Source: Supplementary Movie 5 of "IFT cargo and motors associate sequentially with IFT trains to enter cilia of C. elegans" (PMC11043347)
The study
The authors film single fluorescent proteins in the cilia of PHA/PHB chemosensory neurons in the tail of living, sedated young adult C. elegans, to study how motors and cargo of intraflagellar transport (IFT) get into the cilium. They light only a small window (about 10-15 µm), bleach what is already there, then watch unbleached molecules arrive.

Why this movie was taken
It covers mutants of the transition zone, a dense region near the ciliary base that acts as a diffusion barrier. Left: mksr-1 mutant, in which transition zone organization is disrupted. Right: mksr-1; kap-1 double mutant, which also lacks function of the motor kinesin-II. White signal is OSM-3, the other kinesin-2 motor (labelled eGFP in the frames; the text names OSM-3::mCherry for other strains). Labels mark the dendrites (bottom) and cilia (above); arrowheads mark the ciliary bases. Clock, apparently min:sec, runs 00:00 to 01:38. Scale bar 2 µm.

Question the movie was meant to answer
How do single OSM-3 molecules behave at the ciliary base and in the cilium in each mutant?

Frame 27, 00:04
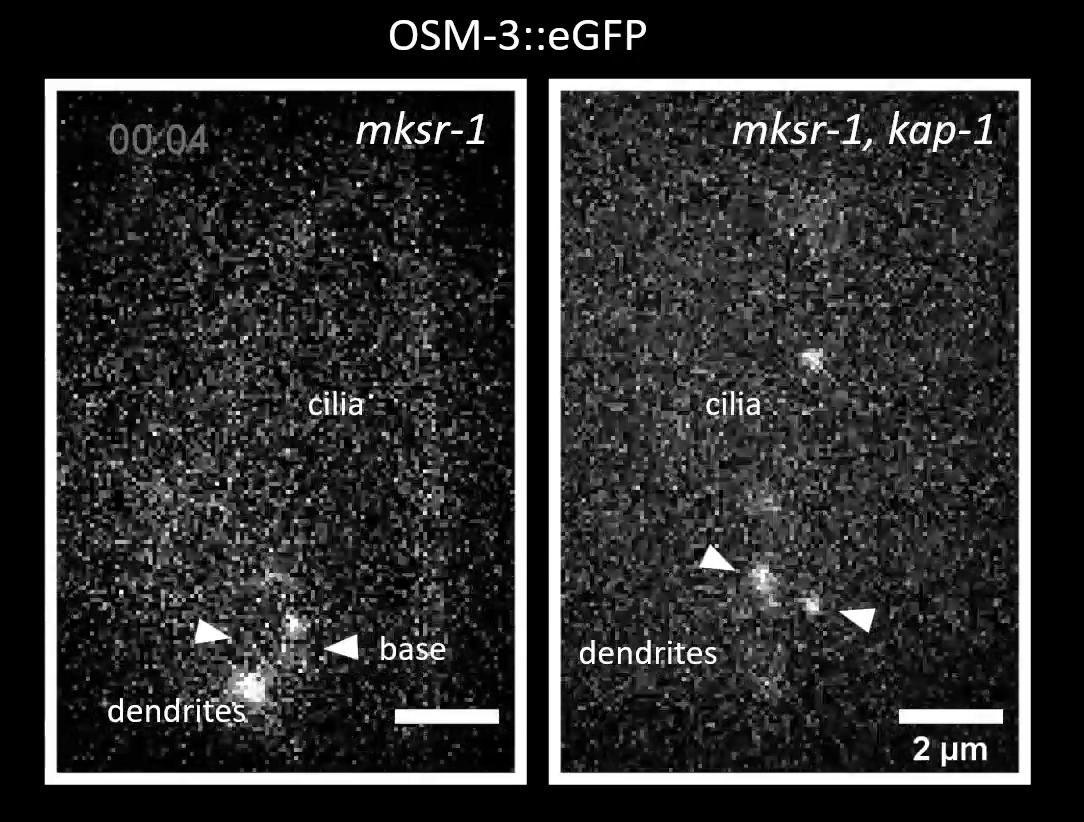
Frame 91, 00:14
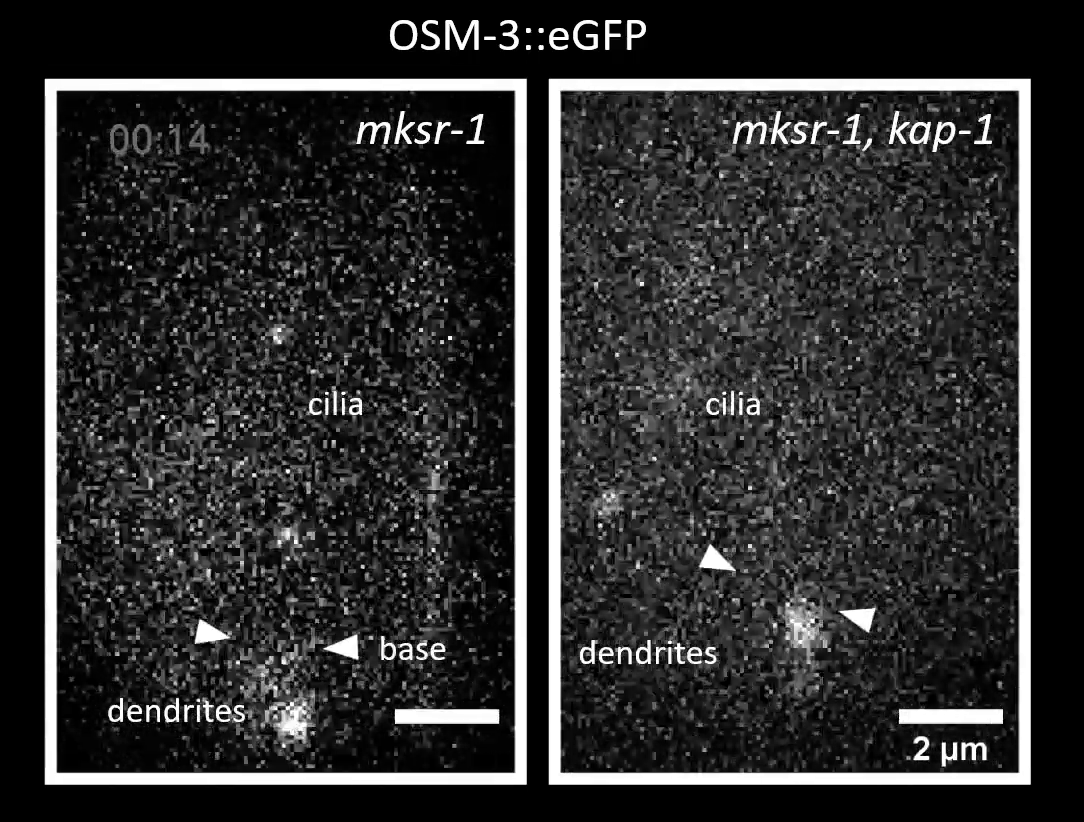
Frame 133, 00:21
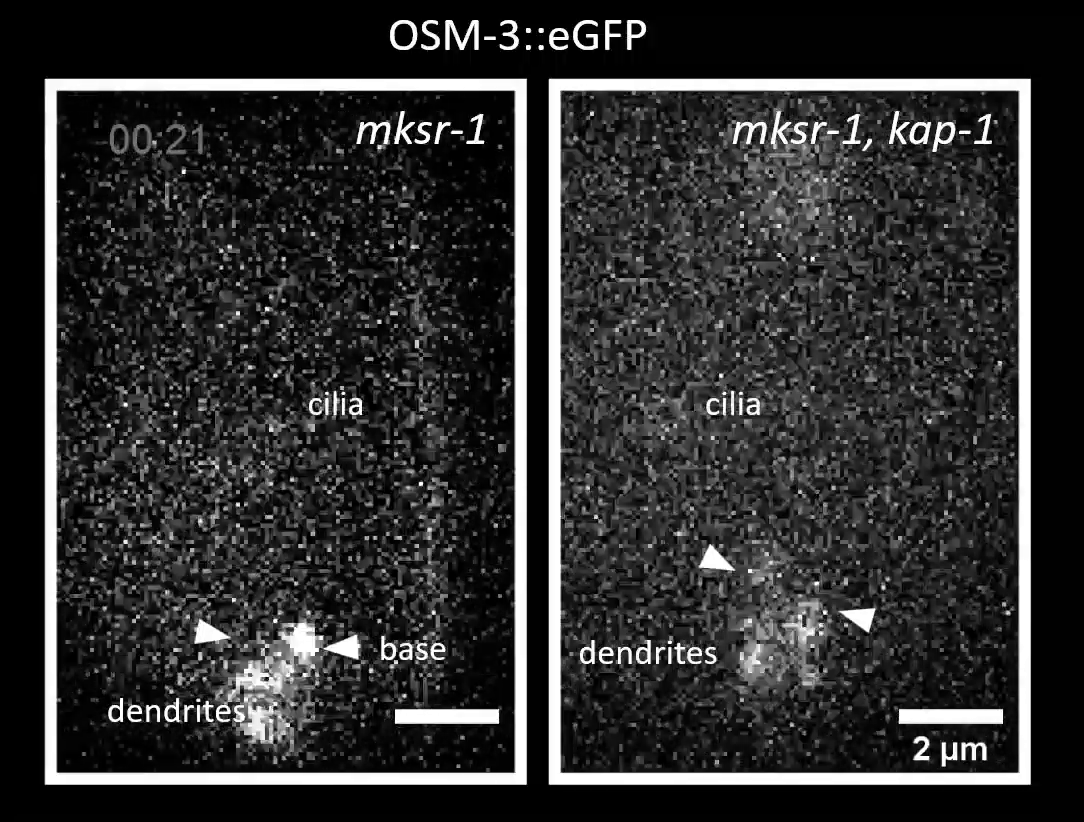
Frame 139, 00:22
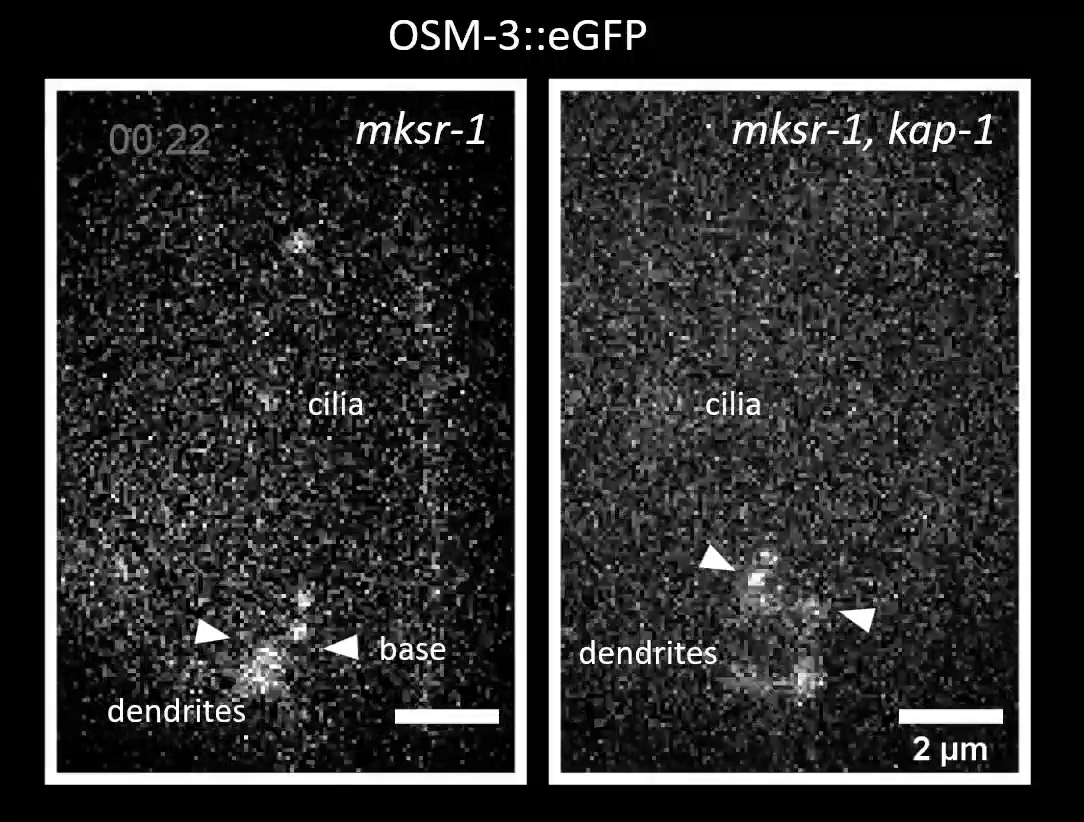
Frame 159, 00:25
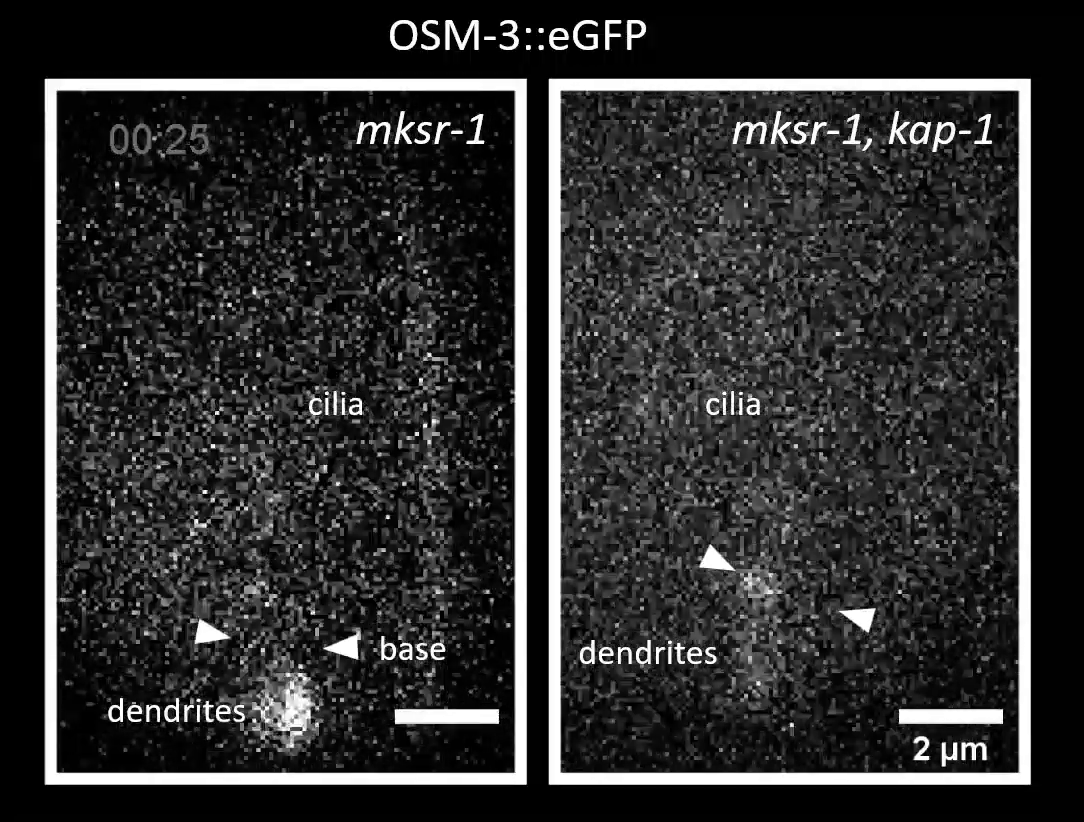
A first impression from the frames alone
Without kinesin-II, OSM-3 waits for seconds at the disrupted base, then is released abruptly into a fast run. Seen: OSM-3 stays or barely creeps at a base for about 4-11 s (about 00:26-00:36, 00:50-00:59, 01:03-01:10). Some holds end with creep at 0.1-0.4 µm/s and then runs near 1.3-1.7 µm/s. mksr-1 entrants mostly glide in without such holds. Established: kinesin-II normally carries trains through the transition zone, and OSM-3 can power anterograde transport alone. Inference: a two-state release rather than uniformly slow movement. The limiting step may be OSM-3 activation, train assembly or recruitment of enough motors, and it persists although the MKS gate is disrupted. Successive motors at one site could mimic a long hold.

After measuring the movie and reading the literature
Without kinesin-II, OSM-3 lingers, then runs
When worms lack both kinesin-II and a normal ciliary gate, the motor OSM-3 sometimes sits or creeps near the ciliary base for seconds before running into the cilium (3 of 7 followed entries, against 0 of 11 with kinesin-II present), which the source paper already plots and tabulates; the two longest waits contain more than one molecule.

Kinesin-II normally starts IFT trains and takes them through the crowded ciliary gate. The finding says that OSM-3 alone, at a damaged gate, waits for seconds and is then abruptly released.

What cannot be decided comes first. There is no train marker, no single-step analysis and only 0.32 s sampling, so the object that waits and the cause of release are untested.

What is seen: by one rule (at least 2 s within 0.3 µm, plus a speed of at least 1.1 µm/s), 3 of 7 followed entries in the double mutant hold and run, against 0 of 11 in mksr-1, 4 of 7 in kap-1 and 0 of 4 in wild type. Tracks were hand-seeded, one animal per genotype. Base signal is 11-23 times more frequent than signal further up the cilium in the double mutant and 1.4-3.4 times in mksr-1.

Several measurements go the other way. Four of the seven double-mutant entries hold under 2 s, and 2 of 11 mksr-1 entries pass the speed mark. Three of four wild-type entries dwell 1.8 s, just under the limit. Base occupancy in kap-1 resembles wild type. The reader's hold at 63-70 s shows no clear release.

The longest waits are composite. During the 26-37 s and 48-60 s holds brightness dips and climbs up to threefold. One fluorophore would last 11-12 s with odds of 0.02-0.2%. These two are among the three counted holds; the third lasts 2.6 s.

The slow start follows loss of kinesin-II, since it appears in kap-1 with the MKS gate present. Acceleration comes at about 0.25-0.85 µm in the double mutant, and two tracks speed up over several frames. A position-linked acceleration fits as well as a switch.

The paper already shows this. Fig. 6d draws the flat-then-steep tracks and Fig. 6f the speeds. Table 1 lists estimated actual pauses of 1.1-1.9 s in the double mutant, 0.4-0.8 s in kap-1 and none in mksr-1, which answers the reader's main test. Wild-type and kap-1 counterparts are in Fig. 3 and Supplementary Fig. 6. The text describes slow movement, then acceleration beyond about 0.5 µm.

My reading: OSM-3 can start trains alone but slowly, and speeds up past the first part of the gate (about 75%). Motor activation, train assembly, motor number and gate drag cannot be separated here. What remains is a caution: long base signals in this movie are not single-molecule dwell times.

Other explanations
1. One OSM-3 molecule held 11-12 s, then released by a switch. For: continuous position and a sharp kink at 37 and 60 s. Against: dips and multi-fold changes in intensity; survival odds of 0.02-0.2%. About 5%. Shorter single-molecule holds are plausible: the authors' tracks include them.

2. Only successive short visits, no real hold. For: two of three counted holds are composite. Against: the continuous 50.8-55.1 s track and the authors' track plot. About 15% as the complete explanation for this movie. The deciding test, single-step analysis, was not possible on compressed, display-scaled frames.

3. OSM-3 activation limits release. For: autoinhibition by elbow phosphorylation is published. Against: untested here. About 20% as a contributor.

4. Drag inside a still partly crowded transition zone rather than delayed release. For: creep within the zone, acceleration at a broadly similar place, earlier and faster in the double mutant than in kap-1. Against: some signal is nearly static at 0 µm. About 45% as a contributor; compatible with the best explanation.

5. Drift, focus, display or dendritic glow. Against: flat panel median, no repeated frames, recurrence in kap-1. For: glow inflates base counts, including the 7.5 s mksr-1 signal, and the drift check was weak. About 5%.

6. Animal-to-animal difference or choice of tracks. One animal per genotype and hand seeding; the paper's 10-16 cilia per OSM-3 genotype point the same way. About 5%.

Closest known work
Nearest: PMC11043347 (opened), the source itself. Same genotypes, pause and acceleration, with far more tracks. Left as new: only the caution that two long base signals in this movie are composite, and that a discrete switch is neither claimed nor shown.

PMC11970479 (opened, passages): same laboratory, IFT-B, IFT-A and BBSome pause at the base on assembling trains, then speed up through the transition zone. Same motion, different proteins; kap-1 entry was not found in the passages read.

PMC5331336 (opened, passages): IFT-dynein and kinesins slow in the transition zone; kinesin-II as import motor. No double mutant seen.

PMC12158429 (opened, passages): OSM-3 elbow phosphorylation and autoinhibition; possible mechanism, no base dwell times seen.

PMC12020746: attempted, not available. Prevo et al. 2015 (kinesin-2 handover) seen only as a citation.

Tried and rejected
Single-molecule reading of the 11-12 s holds: rejected. Parabola against two lines: favours a kink, not decisive. Automatic track of the 93 s event jumped to another particle and was retraced with a guided ridge. The wild-type kymograph in a check used a 60 s axis although the clock shows 39 s; checks use 39 s. Fitted starting pieces of the mksr-1 tracks at 21 and 90 s are unreliable. Single-step photobleaching analysis, bleaching-corrected dwell times and co-imaging could not be done from these files. Searches for a separate report of double-mutant dwell times found none beyond the source.

